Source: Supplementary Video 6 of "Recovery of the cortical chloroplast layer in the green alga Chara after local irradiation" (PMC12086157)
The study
The authors locally irradiate the large cylindrical internodal cells with intense light, follow the layer of chloroplasts at the cell periphery over the following weeks, and test the part played by the cytoskeleton with inhibitors. These cells have a cortex with files of chloroplasts and, beneath it, an endoplasm associated with actin bundles.

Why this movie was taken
It belongs to the tests with cytochalasin D, a drug that acts on actin. Three bright field time series of an internodal cell are placed side by side: before the drug (left, "- cytochalasin"), after 30 min in cytochalasin D (middle; the caption says "20" without a unit, presumably 20 µM) and after 1 hour back in artificial fresh water (right, labelled "recovery 1 hour"). There is no fluorescent marker. The clock at lower left runs from 0.0 to 38.4 s; the one above the right panel from 0 to 30.96 s, so the panels may not share one frame interval. The middle panel has no visible clock. The scale bar in the right panel is 100 µm.

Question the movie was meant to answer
How does movement in the endoplasm compare before the drug, in the drug, and after its removal?

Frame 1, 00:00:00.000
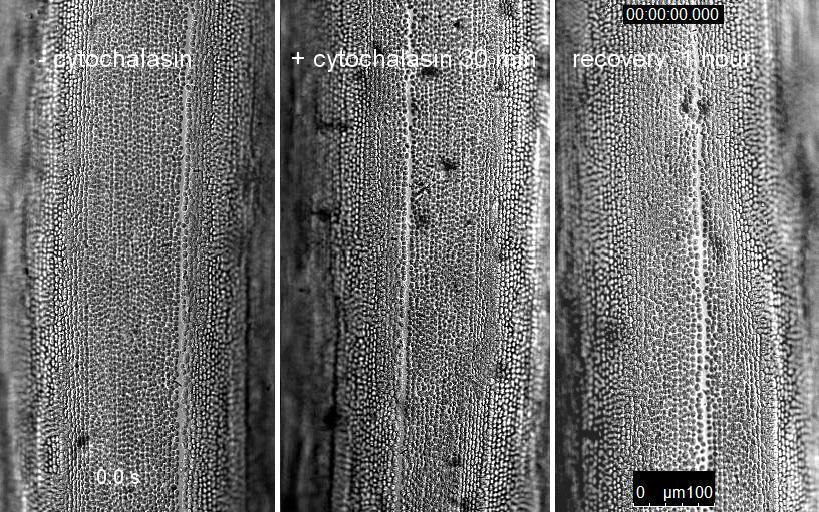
The Chara internodal cell is a giant cylinder whose stationary cortex holds a single layer of chloroplasts packed in files. All three panels show this layer as closely set small discs, so at this scale it looks intact before the drug, in it and after washout. The narrow chloroplast-free stripe along each panel is most likely the neutral line, the boundary between the two opposing streams of endoplasm.

From other work on characean cells, actin bundles of uniform polarity run along the inner face of the chloroplast files. Myosin XI, carried on endoplasmic reticulum and other organelles, walks along them and drags the endoplasm at tens of micrometres per second, mixing the contents of a cell too large for diffusion alone. Opposite actin polarity on the two sides of the neutral line gives the up-and-down circulation. Cytochalasin D disturbs actin, so the experiment asks whether the endoplasm stops while the cortex stays put, and whether the effect reverses.

One frame cannot show streaming or its arrest. The dark bodies, most numerous in the drug panel, could be endoplasmic aggregates or material on the cell surface. Whether they or the faint texture beneath the chloroplasts move will be the test.

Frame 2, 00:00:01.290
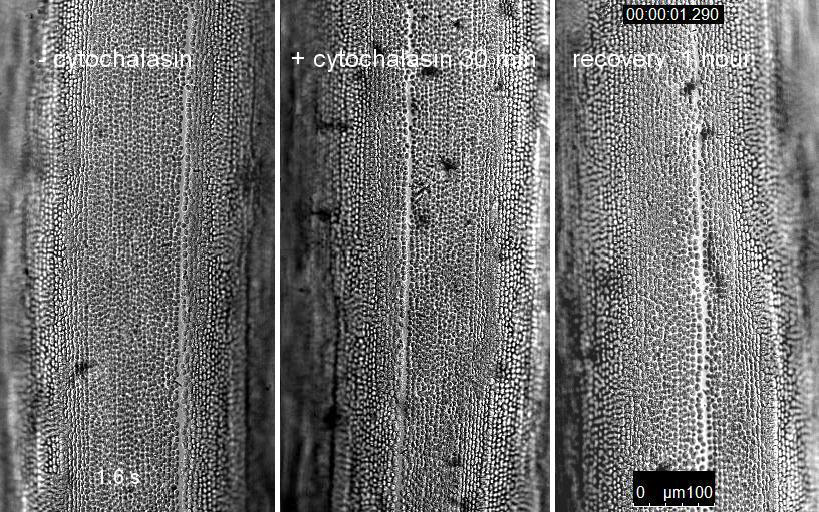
Before the drug and after washout, the endoplasm is streaming beneath a stationary cortex, while in cytochalasin it appears arrested. In the untreated cell a dark body on the flank travels about 90 µm along the cell axis in 1.6 s, near 55 µm/s if the scale is shared, and the chloroplast files above it keep their places. Across the chloroplast-free stripe, a blurred body on the other flank moves the opposite way at about 50 µm/s, so both streams are running before the drug.

After recovery, two bodies flanking the stripe move apart in opposite directions, at roughly 17 and 24 µm/s, confirming that the stripe is the neutral line. A long streak, ahead of the second and slightly farther out, moves with it at about 33 µm/s. Drag between opposing streams probably slows cargo near the line, so these speeds do not show how complete recovery is.

The movement places these bodies in the endoplasm rather than on the surface. Those in the drug hold position, as expected if actin disturbance stops myosin-driven transport, though some could be surface material. Renewed two-way flow suggests that actin tracks on both sides are working again with opposite polarity.

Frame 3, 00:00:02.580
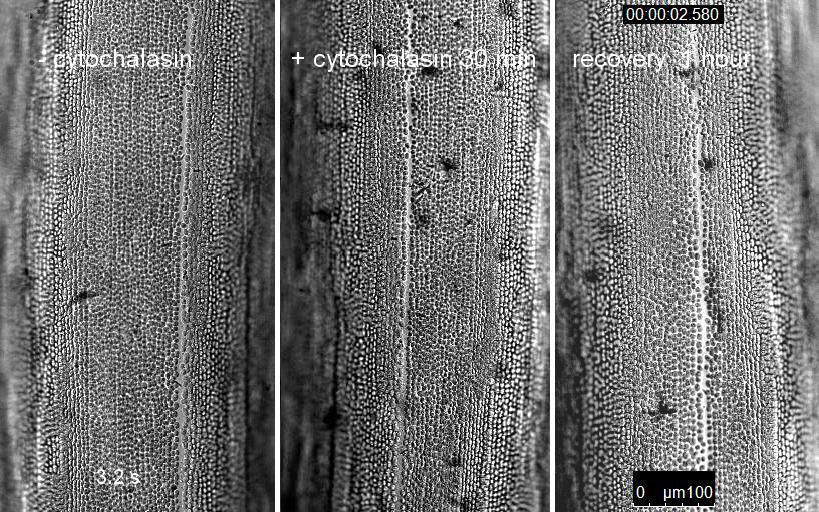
Streaming continues before the drug and after washout, and the recovered cell now shows how speed changes across the stream. In the untreated cell, the same dark body covers about 90 µm more in 1.6 s, holding near 57 µm/s, as expected of steady transport along continuous actin tracks.

After washout, bodies beside the neutral line creep at roughly 15 µm/s on one side and 30 µm/s on the other, in opposite directions as before. A body about 50 µm from the line travels with the slower one but at about 55 µm/s, although the scale bar may partly have hidden its start. This supports drag between the opposing streams as the reason for slow cargo near the line. It also suggests that, away from the line, myosin-driven flow has nearly regained its pre-drug speed, though one body per condition cannot prove full recovery.

In cytochalasin, the prominent bodies again hold position. The cortical chloroplast files stay in place in all three conditions, so the arrest concerns the endoplasm.

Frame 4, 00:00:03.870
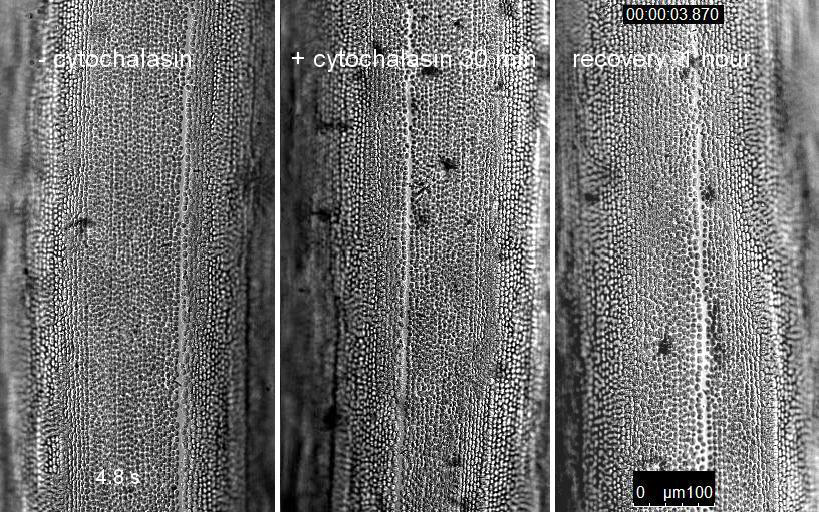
Streaming persists before the drug and after washout, and the recovered endoplasm now shows a clearer speed gradient away from the neutral line. On one side, cargo about 50 µm from the line, now visible at both times, travels at about 60 µm/s. This removes the earlier doubt about its start. A body about 130 µm away, probably the same one in both frames, covers nearly 100 µm, or about 75 µm/s. Across the line, a compact body and an elongated streak move the opposite way at only about 29 and 34 µm/s.

The gradient fits shear between the opposing streams. The body 50 µm out also changes outline, perhaps because it turns in this shear. The untreated cell's tracked body lies about 130 µm from its own neutral line too, and still moves near 56 µm/s. Recovered flow on the flank is therefore at least comparable, if the panels share a scale.

In cytochalasin, nothing is carried along the cell, so the arrest is sustained. Chloroplast files stay put throughout.

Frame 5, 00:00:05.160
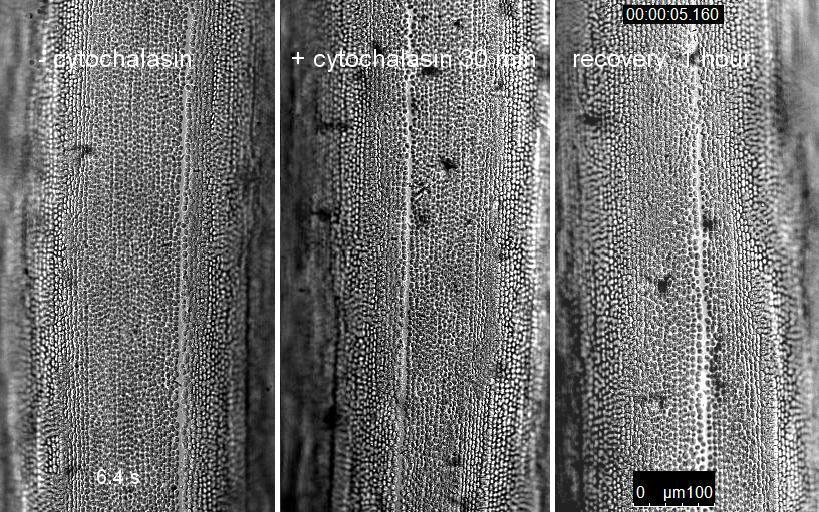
The recovered endoplasm keeps circulating, and neighbouring cargo on one side of the neutral line moves as one stream. The tracked body about 50 µm out moves at about 57 µm/s. A new one, some 60 µm out, follows at about 59 µm/s, though the scale bar may have partly hidden its start, and the difference is too small to rank them. The gradient shows only over wider distances: the body farthest out makes about 73 µm/s, while across the line the compact body and the streak, both close to it, move the opposite way at about 28 and 33 µm/s. Such broad ordering fits shear between opposing streams better than chance differences in how each body is driven.

The 50 µm body changes outline again, probably by tumbling or deforming. Chloroplast outlines stay visible and fixed across it, as expected of cargo sliding beneath an anchored cortex.

The untreated cell's flank body holds about 57 µm/s, and smaller ones follow behind it. In cytochalasin, the bodies show no streaming, although that panel's missing clock prevents turning any residual shift into a speed.

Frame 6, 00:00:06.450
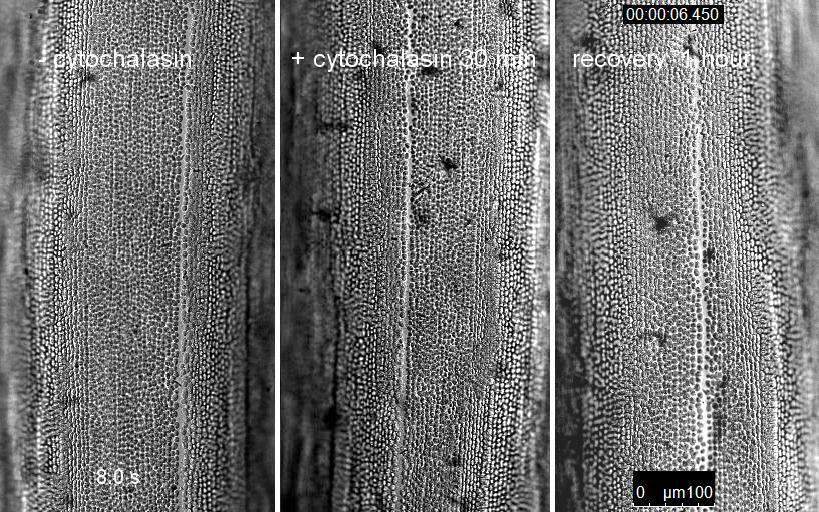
The endoplasm keeps streaming before the drug and after washout. In the untreated cell, a second dark body follows the first on the flank at about 52 and 55 µm/s, while fine granules 30 to 40 µm from the neutral line make about 64 µm/s. Flow there does not simply rise with distance from the line; how closely cargo lies beneath the actin tracks may matter as much.

After washout, the bodies about 50 and 60 µm from the neutral line both move near 60 µm/s. A gradient still holds more broadly, from about 30 µm/s beside the line in the opposite stream to about 75 µm/s some 130 µm out. The nearer body's spiky outline changes too much to show which way it turns.

Recovered flow about 130 µm out is at least comparable to pre-drug flow there. Chloroplasts stand about 15% farther apart along their files in the recovered view, however, so a difference in magnification could explain part of its higher speed.

In cytochalasin, streaming remains arrested beneath an unchanged cortex, though one body beside the neutral line has crept roughly 2 µm since the start.

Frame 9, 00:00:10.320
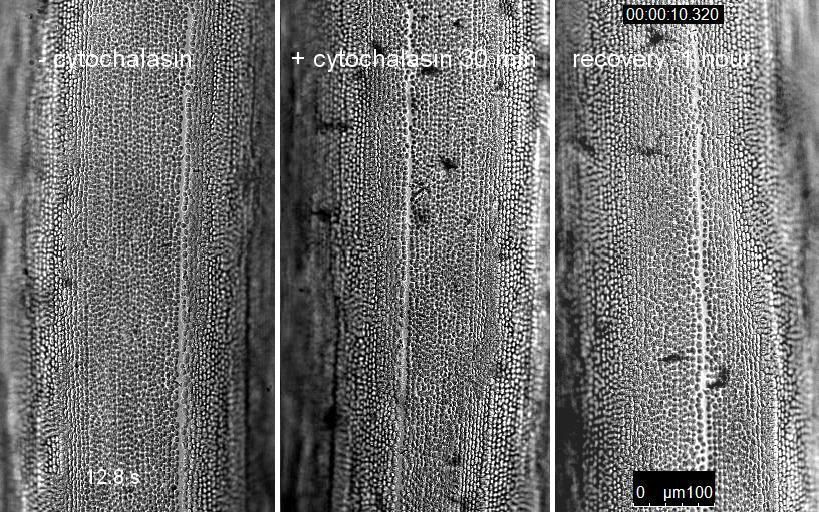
The recovered endoplasm keeps streaming at steady speeds, and one body's changing path now tests the gradient directly. The compact body beside the neutral line drifts outward, from roughly 11 to 20 µm, and speeds up from about 36 to 41 µm/s. On the opposite side, a newly visible body about 30 µm out travels at roughly 49 µm/s, between this and the 60 µm/s of the two bodies 50 to 60 µm out. A change of speed within one body argues for position in the flow rather than differences in attached motors, though a change in depth could contribute.

In Chara, the actin bundles that carry streaming attach to the inner face of the chloroplasts, and the neutral line has none (PMC4493373), so nearby cargo is probably dragged passively by both streams. The new body swings crosswise and the compact one opens into a hook, as loose aggregates might in shear.

In the untreated cell, later cargo continues at about 52 to 56 µm/s. In cytochalasin, the body beside the line has crept between 4 and 5 µm in all, negligible beside streaming, and the cortex stays fixed throughout.

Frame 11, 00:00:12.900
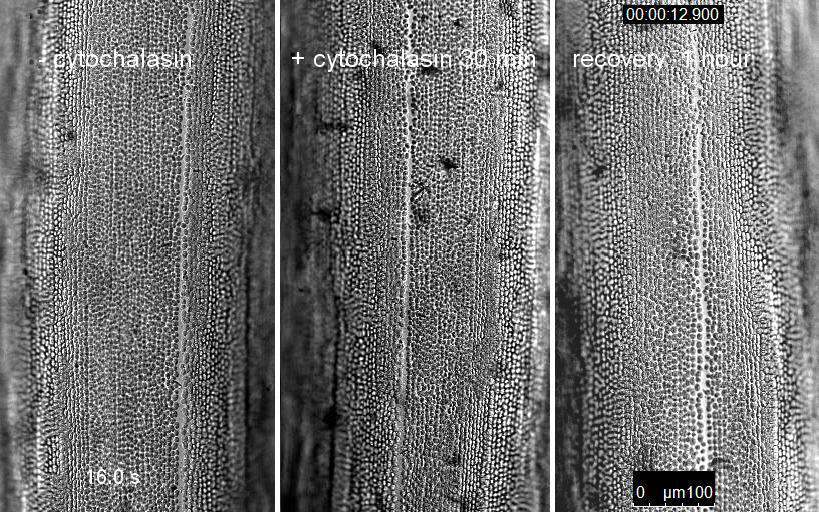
The recovered endoplasm keeps circulating at undiminished speed, and one aggregate now seems to be stretched by the shear. The body that lay crosswise about 35 µm from the neutral line moves along at roughly 50 µm/s while shifting to about 20 µm from it. It becomes fainter and more elongated along the cell axis, with its inner end lagging, as expected if the stream pulls harder on the outer part. This change of shape makes its speed too uncertain to show whether it slows nearer the line. Sinking or partial break-up could also explain the fading.

Across the line, the compact body holds near 40 µm/s about 20 µm out, so its earlier outward drift has not continued. Another body, about 120 µm out, travels at about 76 µm/s, matching earlier cargo there and suggesting a stable flow pattern.

The untreated cell's cargo remains near 56 µm/s. In cytochalasin, the bodies stay arrested, and the cortical files are unchanged in all three conditions.

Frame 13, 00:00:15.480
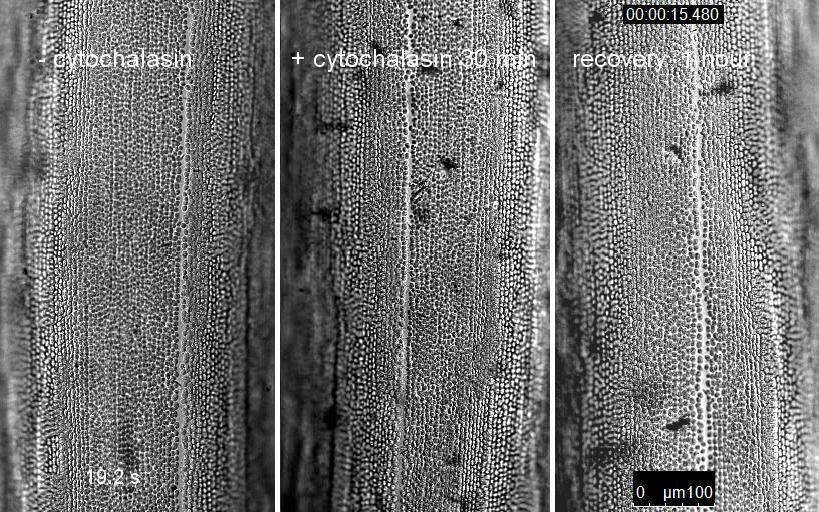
The recovered endoplasm keeps streaming in both directions, and depth now appears to matter as well as distance from the neutral line. A blurred aggregate about 65 µm out moves at only about 32 µm/s, whereas sharper cargo 50 to 60 µm out earlier reached 60 µm/s. It may lie deeper, perhaps in vacuolar sap dragged along by the endoplasm, since in other characean cells this movement falls off with distance into the sap (PMC4958633). A blurred patch in the untreated cell seems similarly slow.

The fading aggregate drifts back to about 30 µm from the line at roughly 50 µm/s and becomes compact and dark again. This weakens my earlier reading of stretching or break-up; turning or a change in depth fits better. Across the line, a body at a similar distance moves the opposite way at about 52 µm/s, so both streams show comparable recovery here. Cargo about 120 to 130 µm out still reaches about 74 µm/s.

In cytochalasin, the body beside the line has now crept about 7 µm at a steady pace, and the chloroplasts around it have not shifted, so this is movement inside the cell rather than drift of the whole specimen.

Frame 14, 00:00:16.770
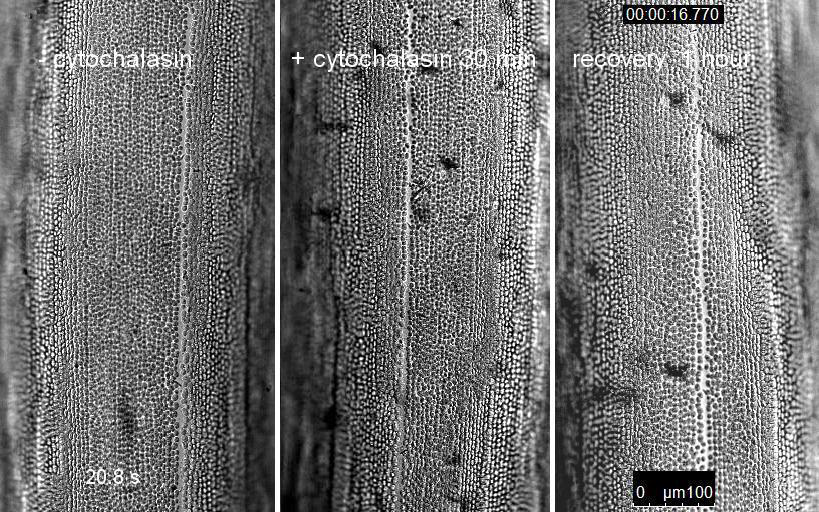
The recovered endoplasm keeps streaming both ways, and the blurred aggregates continue to lag, which strengthens the case for a slower layer. The one about 65 µm from the neutral line moves at only about 32 µm/s, while a sharper body half as far out gains on it at about 52 µm/s. Lateral distance alone would predict the reverse. In the untreated cell, the blurred, elongated patch travels at about 26 µm/s, less than half the speed of earlier sharp cargo. A slow layer is therefore not a sign of incomplete recovery. These aggregates probably lie deeper, in endoplasm or sap farther from the actin tracks, though focus gives no measured depth.

Near the line, the body that had faded now moves at about 49 µm/s, with no sign of break-up. Across it, opposing cargo fades and slants while travelling at about 46 µm/s, again perhaps by turning or sinking.

Cytochalasin-treated bodies show no streaming beyond the slow creep beside the line, and the cortical files keep their places in all three conditions.

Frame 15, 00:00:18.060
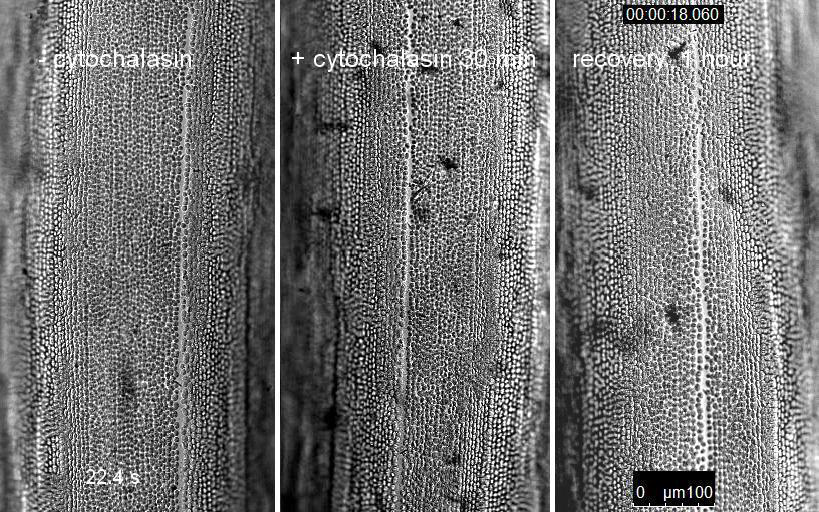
The recovered endoplasm keeps circulating, and two aggregates now seem to turn as shear between the opposing streams predicts. The body about 33 µm from the neutral line advances at roughly 52 µm/s while swinging from crosswise to oblique, its outer end leading. Across the line, the slanted body shortens and aligns closer to the cell axis, travelling the other way at about 54 µm/s. Both turn in the same sense, as expected if each stream pulls harder on the outer end. The second body's earlier dip to 46 µm/s probably reflected this turning more than slower flow.

The body that had faded moves at about 45 µm/s about 20 µm from the line, while cargo near 135 µm out again reaches about 75 µm/s. The blurred aggregate in this cell overlaps faster material, so its speed is uncertain, but the untreated cell's patch remains slow at about 27 µm/s, supporting a slower layer.

In cytochalasin, streaming remains absent; the body beside the line only creeps.

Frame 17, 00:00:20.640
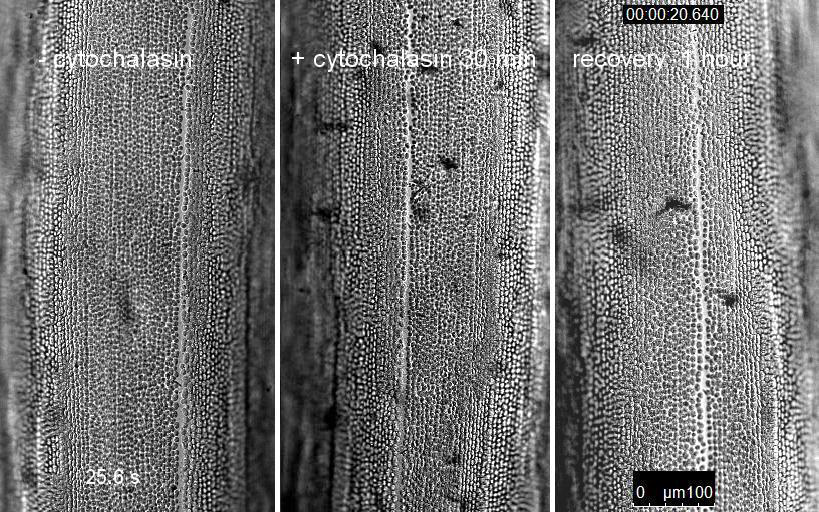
The recovered endoplasm keeps streaming both ways, and its loose aggregates continue to tumble in the shear. About 35 µm from the neutral line, one holds about 53 µm/s while opening from a compact clump into a crosswise arch. Its trailing limb swings outward and its inner limb drops back, both turning in the sense expected if flow is faster away from the line. Across the line, an aggregate at a similar distance averages about 52 µm/s the opposite way. It lengthens along the cell axis, then becomes compact with a limb lagging beside the line, so turning rather than changing drive probably explains its uneven apparent speed.

The overlap on the outer side is resolving: a darker body about 100 µm out now sits ahead of a fainter blurred patch, supporting a slower, probably deeper layer. The untreated cell's blurred patch also stays slow, near 28 µm/s, whereas recovered cargo about 140 µm out reaches about 74 µm/s.

Cytochalasin-treated bodies remain arrested, and the cortical files stay fixed in all three conditions.

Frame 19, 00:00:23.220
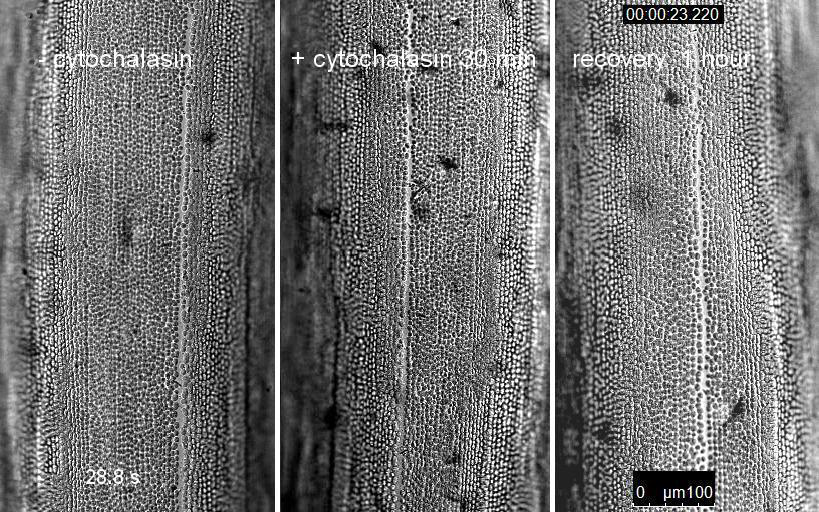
The untreated cell now shows its opposing stream close to the neutral line, not only on the flank. A dark body has entered across the line, about 30 µm out, and moves opposite to the blurred patch at about 51 µm/s. This gives a close pre-drug match for large cargo: recovered aggregates 30 to 40 µm from their line average about 50 and 53 µm/s in opposite directions. Near the line, then, washout has probably restored myosin-driven flow to about its original speed, assuming shared scale and reliable clocks.

The overlapping recovered cargo has separated. The darker body, about 100 µm out, moves at about 52 µm/s and leaves behind the blurred patch, which travels at only about 30 µm/s, much like the untreated cell's patch. This supports a slower, probably deeper layer in both conditions.

One recovered aggregate draws into a compact clump. The other turns past the cell axis in the same sense as before, as continued tumbling in shear would predict. In cytochalasin, several bodies on one side of the line have crept between about 2 and 10 µm, all the same way, while those on the other side and the cortex have hardly moved.

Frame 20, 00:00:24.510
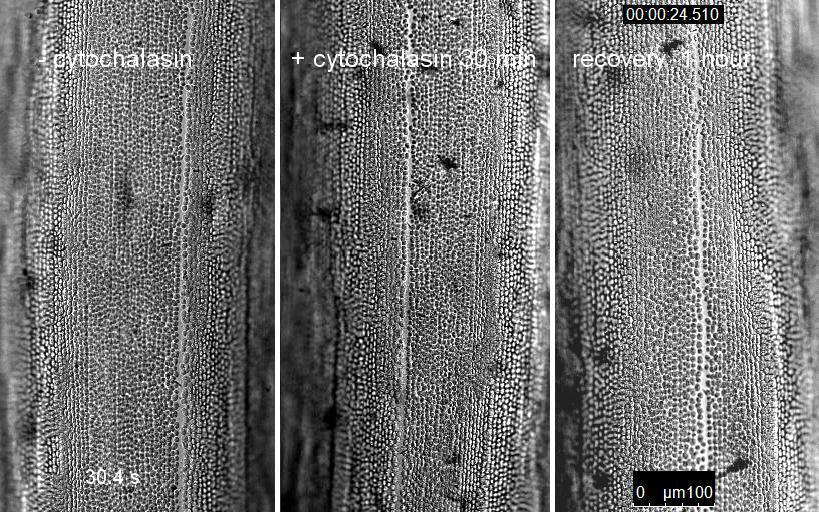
The recovered endoplasm keeps both streams running, and its loose aggregates go on turning as the shear between them predicts. About 30 µm from the neutral line, the compact clump spreads into an oblique body while advancing at roughly 50 µm/s. Across the line, the opposing aggregate swings from nearly axial toward crosswise at about 53 µm/s, its outer end catching up with the inner one, although the scale bar lies close to its tip. Both orientations fit continued rotation in the same sense as before.

In the untreated cell, the body across the line also changes form, becoming fainter and more elongated along the axis at about 52 µm/s. Such changes therefore need not be a remnant of drug damage; turning or sinking could cause this one.

The blurred patches still lag in both conditions, at about 30 and 29 µm/s, so the slower layer is persistent. Cytochalasin-treated bodies still show no streaming, only the one-sided creep, and the cortical chloroplast files remain anchored throughout.

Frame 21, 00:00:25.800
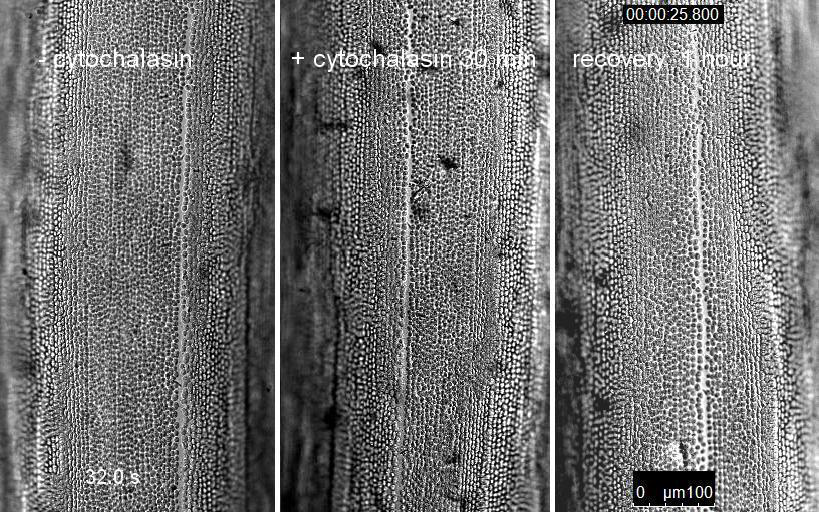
The recovered endoplasm keeps circulating and brings new cargo into view while older aggregates leave it, so flow is not confined to a few persistent clumps. About 30 µm from the neutral line, a bright, refractile body with a dark edge has emerged beside the scale bar. It differs from the earlier dark aggregates and could be a vacuolar or endoplasmic inclusion, but with only one position its speed is unknown. Farther out, at about 125 µm, two dark bodies probably each advance by nearly 100 µm, or about 73 µm/s, matching earlier cargo there. The aggregates tumbling beside the line are no longer visible, so their rotation cannot be followed further.

The blurred patches still lag, at roughly 30 µm/s in both conditions, supporting a lasting slow layer. In the untreated cell, the body across the line fades further but holds about 52 µm/s, so fading does not by itself mark slow cargo.

In cytochalasin, no cargo streams in or out, and the slow creep on one side of the line continues beneath fixed cortical files.

